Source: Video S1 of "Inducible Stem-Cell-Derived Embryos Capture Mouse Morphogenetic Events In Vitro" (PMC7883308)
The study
The authors build mouse embryo-like structures (iETX embryos) by mixing embryonic stem (ES) cells, trophoblast stem (TS) cells and ES cells given a pulse of the transcription factor Gata4 with doxycycline. The Gata4-induced cells form an outer layer resembling visceral endoderm, around an ES and a TS compartment.

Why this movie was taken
Fixed samples cannot show how cells expressing markers of the anterior visceral endoderm (AVE, a signalling centre) behave over time. Here the induced cells carry Cerl-GFP: GFP driven by the promoter of Cerl, an AVE marker. One live structure is shown in three panels: transmitted light (left), GFP in grey (middle), merge with GFP in green (right). Confocal imaging, one frame every 20 min; the clock runs from 00:00:00 to 16:20:00. Scale bar 30 µm. Compartments and orientation are not labelled; the exact culture age at time zero is not given for this clip.

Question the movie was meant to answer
Where are the Cerl-GFP-positive cells, and does their number, brightness or position change over time?

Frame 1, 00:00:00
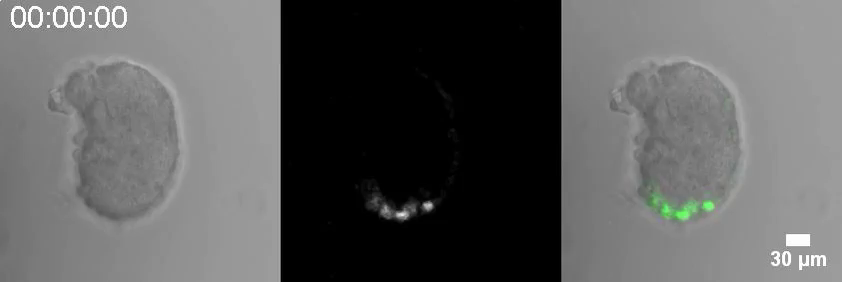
This iETX structure is a self-assembled stand-in for the early post-implantation mouse embryo: an ES compartment resembling epiblast, a TS compartment resembling extraembryonic ectoderm, and an outer layer of Gata4-induced cells acting as visceral endoderm. In mouse embryos, the AVE arises at the distal tip, where visceral endoderm is furthest from inhibitory extraembryonic ectoderm signals and is exposed to Nodal from the epiblast. Its cells then migrate up one side and secrete antagonists such as Cerl and Lefty1, which restrain Nodal signalling (and Dkk1, which restrains Wnt), keeping that side anterior. The movie asks whether induced cells sharing this marker also move, or change in number or expression. Because GFP is stable, it reports accumulated promoter activity and can outlast it.

At time zero the layer is already regionalised: about four or five strongly Cerl-GFP-positive cells or small clusters form a superficial arc around one rounded end of the roughly 200 µm structure. Their unequal brightness suggests that they differ in promoter activity or in depth. One flank carries only a very faint line, either weak expression or background. The bright end is probably the distal, ES-side tip, but the unlabelled compartments leave this unproven, and one frame cannot show whether the cells arose there or arrived.

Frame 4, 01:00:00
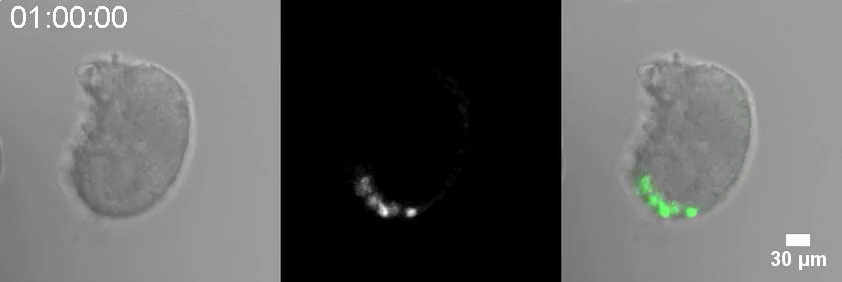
The Cerl-GFP-positive cells hold their places in the outer layer, and there is no convincing migration in this first hour. The whole structure turned by about 20°, mostly in the first 20 minutes. The small cell protrusion at the opposite end swung round by a similar angle, so the GFP arc was carried along with its neighbours. Within the arc, the same four or five bright spots keep their order, with one bright cell still set apart at the end toward the convex flank. Such a turn probably reflects passive settling of a free-floating structure.

The cells nearest the concave flank look brighter and sharper. This appeared as the structure turned, so they probably came better into focus; new promoter activity is less likely. The faint line follows the convex surface throughout, so it belongs to the outer layer, as either weak expression or autofluorescence. Any later migration must therefore be judged against the body, not the field.

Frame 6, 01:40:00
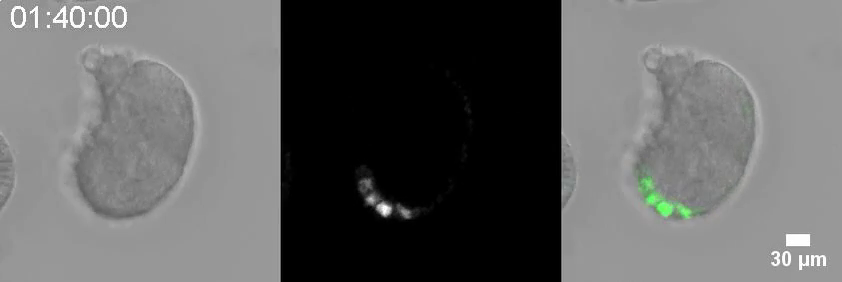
The Cerl-GFP-positive cells stay at the same rounded end, still in a short row within the outer layer, with no advance up either flank. The cell at the convex end of the row has dimmed, and a faint cell now shows just beyond it. A stable GFP would not fade this much in 40 minutes if the promoter simply shut off, and bleaching should have dimmed its neighbours too. This cell more likely tilted or sank out of the optical plane as the fainter one came in, although weak new expression in the latter is possible. The terminal cell also sits perhaps 5–10 µm closer to the brightest cell, which is too little to separate active movement from tilt.

The opposite end supports a slight roll or focus change: its protrusion now resolves into rounded cells set off from the main body by a clearer cleft. These are probably loosely attached, poorly integrated cells, but their identity is unknown.

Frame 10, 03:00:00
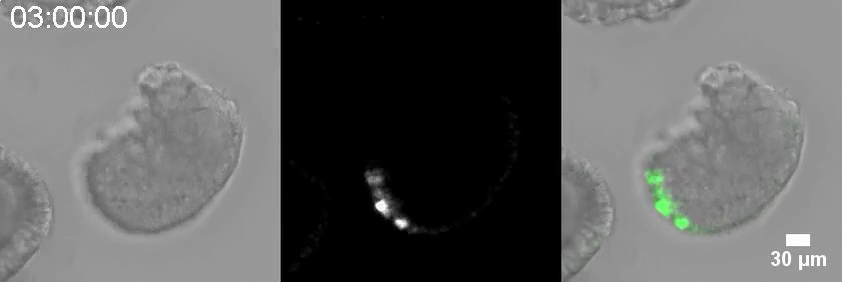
The Cerl-GFP-positive cells still show no clear migration: they keep their order in the outer layer at the rounded end while the whole structure turns beneath them. The body rotated by nearly 30°, about 20° of it in the last 20 minutes. The bright row turned almost as far, so its cells slipped along the surface by less than about 10 µm relative to the body. That slip is toward the concave flank, but it is close to the error of following such a fast turn. Neighbouring structures also shifted into view, pointing to settling or drift rather than directed cell movement.

The terminal cell, which had dimmed, became bright and compact again by 02:20, and its gap from the brightest cell widened back by a few micrometres. This reversal strengthens the view that tilt, not reporter loss or movement, caused the earlier change, although some added GFP cannot be excluded. Its rounder outline need not mean mitosis, since no division follows here.

A neighbouring structure has a similar faint rim, so the signal along the upper convex flank is probably autofluorescence or low promoter activity common to the outer layer. The short tail just beyond the terminal cell is clearly brighter than that rim and may belong to weakly expressing cells.

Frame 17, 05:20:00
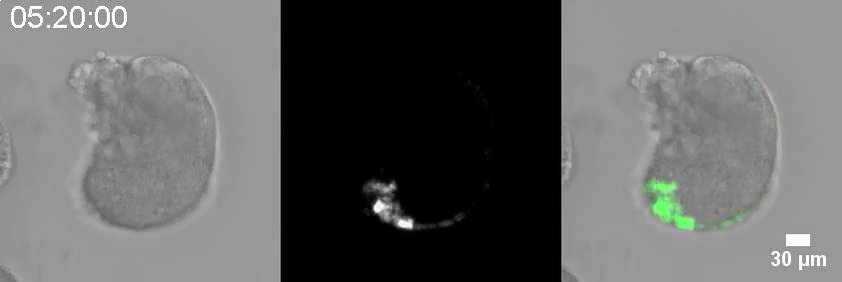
The Cerl-GFP-positive cells now move along the outer layer, away from the tip and up the concave flank toward the notch. The body swings back by about 34° between 03:00 and 05:20, yet the bright cells do not swing back with it. Measured against the body, the brightest cell gains about 30 µm, the terminal cell about 24 µm and the cell nearest the notch about 20 µm, mostly by 04:20. They keep their order, so this looks like a collective shift, as in AVE migration. A roll about the long axis would move cells in and out of view rather than along the outline. Crawling between neighbours cannot yet be told from sliding of the whole cell sheet.

The spaced row also becomes a compact patch that deepens inward, and the terminal cell lengthens along the surface. Crowding, rising reporter or a more face-on view of surface cells could each produce this.

From about 03:40 the outer layer beyond the terminal cell brightens, while the upper convex flank stays at its low level. That local difference weakens autofluorescence as the explanation: these cells probably express Cerl-GFP weakly, although better focus could contribute.

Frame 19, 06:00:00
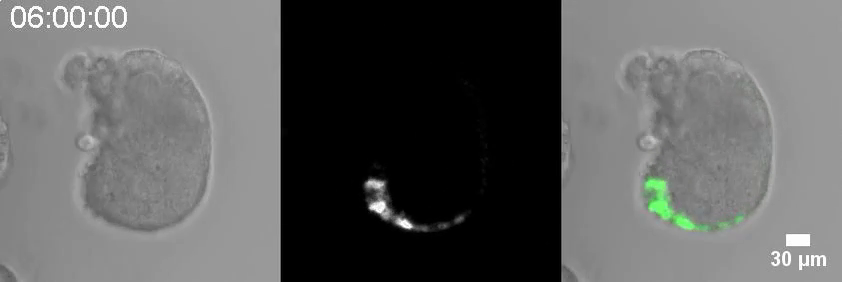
The Cerl-GFP-positive cells pause on the lower concave flank: relative to the body, the brightest and terminal cells move only about 3 µm in these 40 minutes, after the advance of the previous two hours. The group nearest the notch draws in from about 40 to 27 µm wide, so the patch again hugs the outer layer. This favours the earlier inward spread being a tilted or face-on view of surface cells, not cells moving inside. Focus changes at 06:00, so small shifts should not be over-read.

Just past the terminal cell, the outer-layer signal strengthens and resolves into separate spots, while the upper convex flank stays faint. Its far limit barely changes, so the cells there are probably accumulating weak Cerl-GFP in place or coming into sharper focus; the pattern does not suggest cells spreading from the patch.

At the notch, a GFP-negative bump becomes a distinct rounded cell by 06:00. It may be a loosely attached or extruding cell, but the protrusion's changed focus leaves its origin uncertain.

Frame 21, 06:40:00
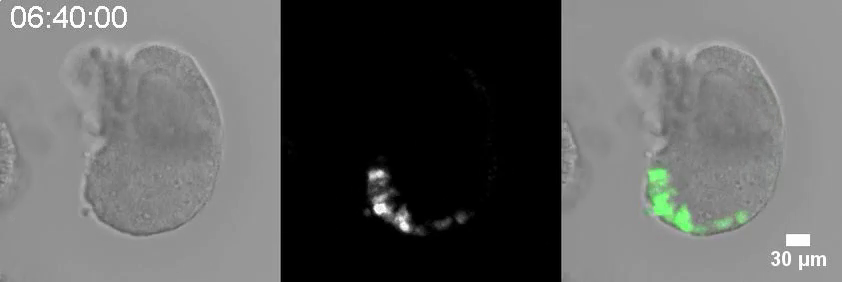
The leading Cerl-GFP-positive cell moves on toward the notch while the cells behind it pause. Its separation from the brightest cell grows from about 30 to 43 µm, and dimmer cells fill the space between. Measured against the body, the leader gains about 10 µm and comes closer to the notch, whereas the brightest and terminal cells shift by 4 µm or less. A leader stepping ahead of its followers would stretch the patch in this way. The protrusion is losing focus, so a slight roll or lengthening of the lobe may exaggerate the step.

The terminal cell of the bright row looks deeper and more wedge-shaped, and the weaker cells beyond it resolve as rounder, separate spots without moving far. Both changes fit a tilted view of a surface layer.

A smooth rounded outline sharpens inside the upper half, above the granular lower half. Together with the deepening notch, this probably marks the TS–ES boundary, which would place the patch on the ES side.

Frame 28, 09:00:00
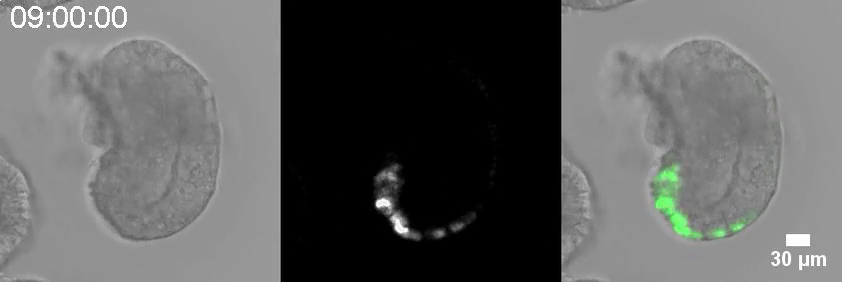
The Cerl-GFP-positive followers now advance up the concave flank and close up behind the leader. Relative to the body, the brightest cell gains about 20 µm, and the terminal cell and the two weaker cells behind it about 20–25 µm each, roughly 0.15 µm per minute. The leader, already beside the notch, moves little. Its gap to the brightest cell shrinks to about 32 µm by 08:00 because the followers catch up, not because it retreats. Cells on the convex side move toward the tip in step with the bright ones, so a whole stretch of the ES-side outer layer takes part. By 09:00 the leader is dimmer and diffuse and its signal bends inward beside the notch, probably because it turns into a fold and out of focus.

The other positive cells flatten into a thin row, and the inward extensions shrink, which supports surface cells now seen edge-on. Faint signal still marks the old far limit of the convex strip, so weakly positive cells probably continue to appear there.

A curved slit appears within the lower half from 08:40, sharp by 09:00. It is probably a narrow lumen between epithelial ES-derived walls, as in epiblast, strengthening the ES-side assignment. It emerges as the notch and protrusion change focus, so it may have existed earlier. The rounded upper outline fades, making it a weaker marker of the TS–ES boundary.

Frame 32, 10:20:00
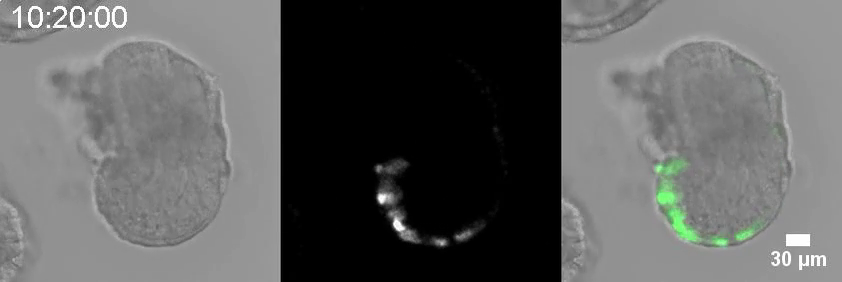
The Cerl-GFP-positive front has reached the notch, and the followers continue up the concave flank behind it. Against the body, the brightest cell gains roughly another 14 µm and the cells behind it about 10–14 µm, mostly by 09:40. Near the notch, the diffuse signal gathers into an inward-pointing bar, with a small spot at the surface by 10:20. Positive cells probably line the side of a deepening cleft, although stretching of one cell or a tilted view could look the same.

The body changes from a kidney shape to two lobes: the notch tightens and a slight indentation with surface bumps appears on the opposite side, between a smoother upper half and a granular lower half. This strengthens the reading of a TS–ES boundary, with the bright signal confined to the ES side and reaching about that boundary. In mouse embryos, AVE cells halt at the equivalent border, where the leading cells change shape and turn sideways; the outer layer over extraembryonic ectoderm hardly rearranges (PMC3042994). The arrival seen here is consistent with such a barrier.

The structure has also grown: its cross-section is about half as large again as at the start. The slit is lost by 09:40, as the whole view rolls, so lumen closure cannot be inferred.

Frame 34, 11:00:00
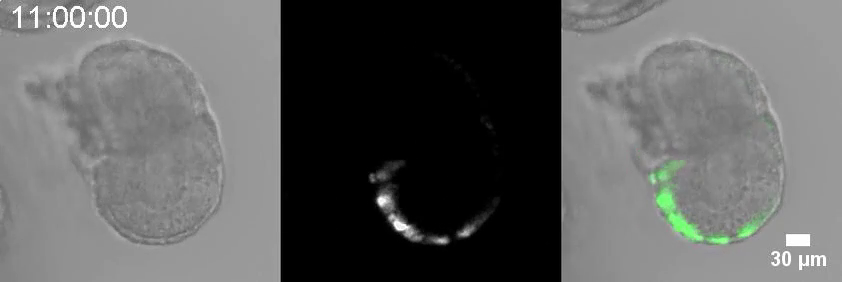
The leading bright Cerl-GFP-positive cells slow at the notch, while weak cells toward the convex flank become more evident. The body turns by about 9° in these 40 minutes; once that is removed, the positive cells keep drifting toward the notch by only 5–9 µm, close to the measuring error. On the convex side, a short streak becomes a longer, brighter wedge by 11:00. Its faint tip was already visible at 10:20, so cells at the rear of the row are probably accumulating reporter or coming into focus, rather than crawling up that flank.

Near the notch, the positive cells still do not pass the probable TS–ES boundary. The surface spot brightens at 10:40 and then dims, while the inward bar becomes longer and more slanted. Cells held up at the boundary while others arrive could be forced inward or sideways, but a changing view of the cleft would look similar.

The boundary reading gains support: by 11:00 the darker upper compartment meets the granular lower one along a line from the notch to an indentation on the convex flank. A thin outer layer is now clearer around the lower lobe, consistent with visceral endoderm-like cells covering an ES core.

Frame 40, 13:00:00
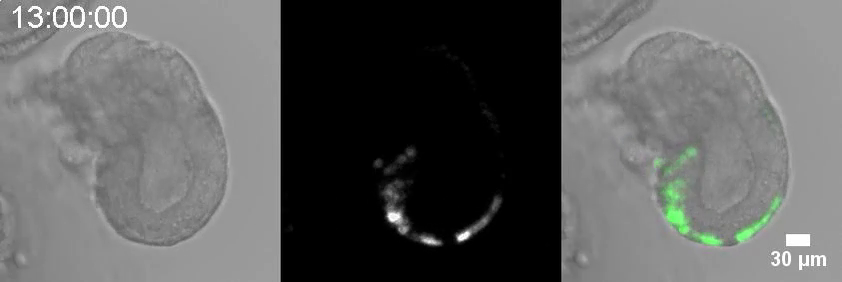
The ES compartment now shows itself as a thick-walled, epiblast-like epithelium around a lumen. A faint pale cavity at 11:40 has a sharp outline by 13:00, which supports the earlier slit being a real cavity and the Cerl-GFP-positive layer being ES-side. It looks wider than at 09:00, but expansion cannot be separated from a better plane.

The Cerl-GFP-positive followers keep moving toward the notch. Relative to the body, the cell at the inner end of the concave-side group shifts about 20 µm and the former terminal cell about 15 µm, while the nearest convex-side cell shifts only about 10 µm. The dark gap between the two sets therefore widens from about 11 to 18 µm. The ES lobe also grows at its tip over this time, so stretching of the covering layer probably adds to the separation.

The inward bar resolves into a chain of small rounded spots from 12:00, so it is probably several cells lining the cleft rather than one stretched cell. The long-tracked brightest cell, now beside the cleft, turns dim and diffuse, probably by tilting or leaving the plane. The convex wedge becomes a brighter, more continuous strip with a steady tip after 11:20. Its inner cell has brightened about threefold since 06:00 while the upper convex flank stayed flat, which favours local reporter accumulation.

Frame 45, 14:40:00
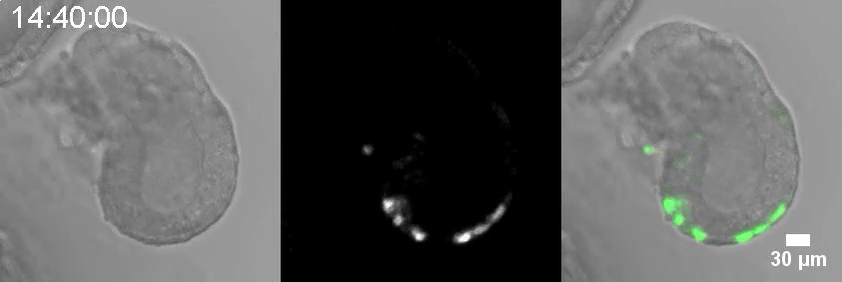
The Cerl-GFP-positive cells separate further into two groups at the ES-side tip. The dark gap between them roughly doubles to about 35 µm, mostly after 13:00. The concave-side cells travel about 20 µm along the surface relative to the body, while the inner end of the convex strip holds its place. Part of the widening comes from the innermost concave-side cell, which changes from a flat streak to a compact spot. The notch region may shift the same way, so how much ground they gain on it is uncertain, but they do leave the convex strip behind.

The lower lobe becomes about 10 µm broader and its lumen looks wider. Lumen growth could spread the covering layer, but the cavity's wall is also blurring, so a roll could contribute.

The cells that reached the notch first disappear: signal along the cleft and from the formerly brightest cell fades progressively, while the small notch spot brightens. Bleaching or general reporter loss therefore fits poorly; the cleft cells probably left the plane. Sideways movement along the boundary is one way, since AVE cells in embryos turn laterally there (PMC3042994); rolling of the body is another. The notch spot now sits outside the body, so it is more likely a loosely attached cell than part of the cleft lining.

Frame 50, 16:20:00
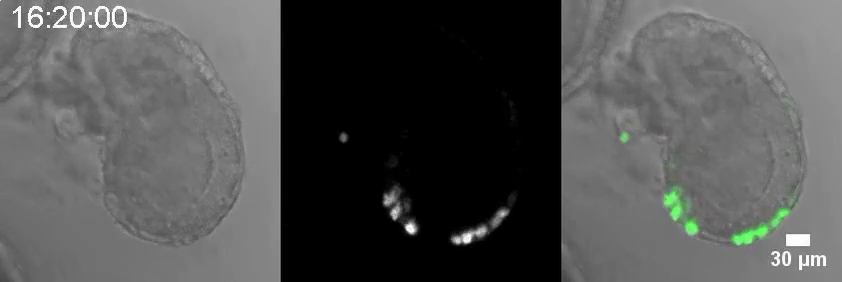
The Cerl-GFP-positive cells end the movie as two groups in the ES-side outer layer, about 40 µm apart. The convex-side strip stays put or nearly so. On the concave side, the innermost cell moves about 14 µm toward the notch and its two neighbours about 10 and 4 µm, so the followers close up on the foremost bright cell. This late step is small and the focus is changing, but it runs in the same direction as the earlier advance.

At the inner end of the convex strip, one bright cell becomes compact and round by 15:00, then resolves by 16:20 into two spots about 11 µm apart, centred on its old position. This may be a division along the surface, although neighbouring cells also sharpen and no chromatin is marked.

Cleft signal has largely gone by 15:20, leaving a faint patch short of the notch that never brightens. The small notch spot moves about 44 µm from its 14:40 position by 15:40, then partly returns, supporting a loosely attached cell. Overall, Cerl-GFP expression persists on the ES side. The bright cells that began at the tip moved along the concave flank, and later-brightening cells from the convex side now occupy the tip.

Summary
In this iETX structure, an outer visceral endoderm-like layer covers an ES compartment at one end and probably a TS compartment at the other. At 00:00:00 the layer is already patterned, with a few bright Cerl-GFP-positive cells at the probable distal ES tip. In embryos, such cells secrete Nodal and Wnt antagonists; this movie reports only promoter activity. Until about 03:00 the row keeps its order and largely turns with the body. From 03:00 to 09:40 the body turns back by about 40° but the bright cells do not. Relative to the body they travel about 55–60 µm up the concave flank, in order, at about 0.15 µm per minute on average, with a pause near 06:00. The leading cell reaches the notch by about 09:00–09:40. From about 03:40 weak cells behind the row brighten, and they too move toward the tip. By 11:00 a granular lower lobe meets a darker upper one, probably the ES–TS boundary, and by 13:00 the lower lobe shows a lumen. The first arrivals then fade from view at the cleft, while later cells part into two groups about 40 µm apart by 16:20.

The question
Largely answered. Cerl-GFP-positive cells stay in the ES-side outer layer; no group is seen to cross the probable TS boundary. Their position changes: they migrate collectively from the tip along one flank to about the boundary (compare 03:00:00, 05:20:00 and 09:40:00). In the field they seem almost still, because the body rotates beneath them, and their steady spacing shows only that they move together. Visible bright cells or clusters rise from about four or five (00:00:00) to roughly seven to nine (16:20:00), and the convex side brightens clearly (compare 03:00:00, 06:40:00 and 13:00:00). New expression is likely, but focus changes and possible division prevent an exact count. The movie cannot tell crawling between neighbours from sliding of a wider sheet, because unlabelled cells are not tracked.

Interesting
1. The advance ends at the notch, where positive cells turn inward and then fade from this plane. In embryos, AVE cells halt at the epiblast–extraembryonic border and their leaders turn sideways (PMC3042994), so a similar barrier may form here without maternal tissue. Confidence is high for the advance, moderate for a barrier. Test with membrane-labelled volume imaging, and with disturbed planar polarity or Lefty1, whose loss lets AVE cells overrun that border in embryos (PMC4216468).

2. Weak cells behind the first bright group brighten late and move toward the tip that group left. Cerl-positive identity may be recruited progressively while the structure grows, its cross-section enlarging by about half in 10 hours; distance from TS-derived inhibitory signals may help. Confidence is moderate for reporter accumulation, low for the mechanism. Test with a destabilised Cerl reporter, single-cell tracking and changes to Nodal or BMP signalling.

3. The domain splits as the lumen appears to widen. Concave-side cells move on faster than the convex-side strip, and growth of the ES lobe may stretch the layer between them. Confidence is high for the gap in this view, low for its cause. Test with lumen deflation and a marker of the neighbouring outer-layer cells.

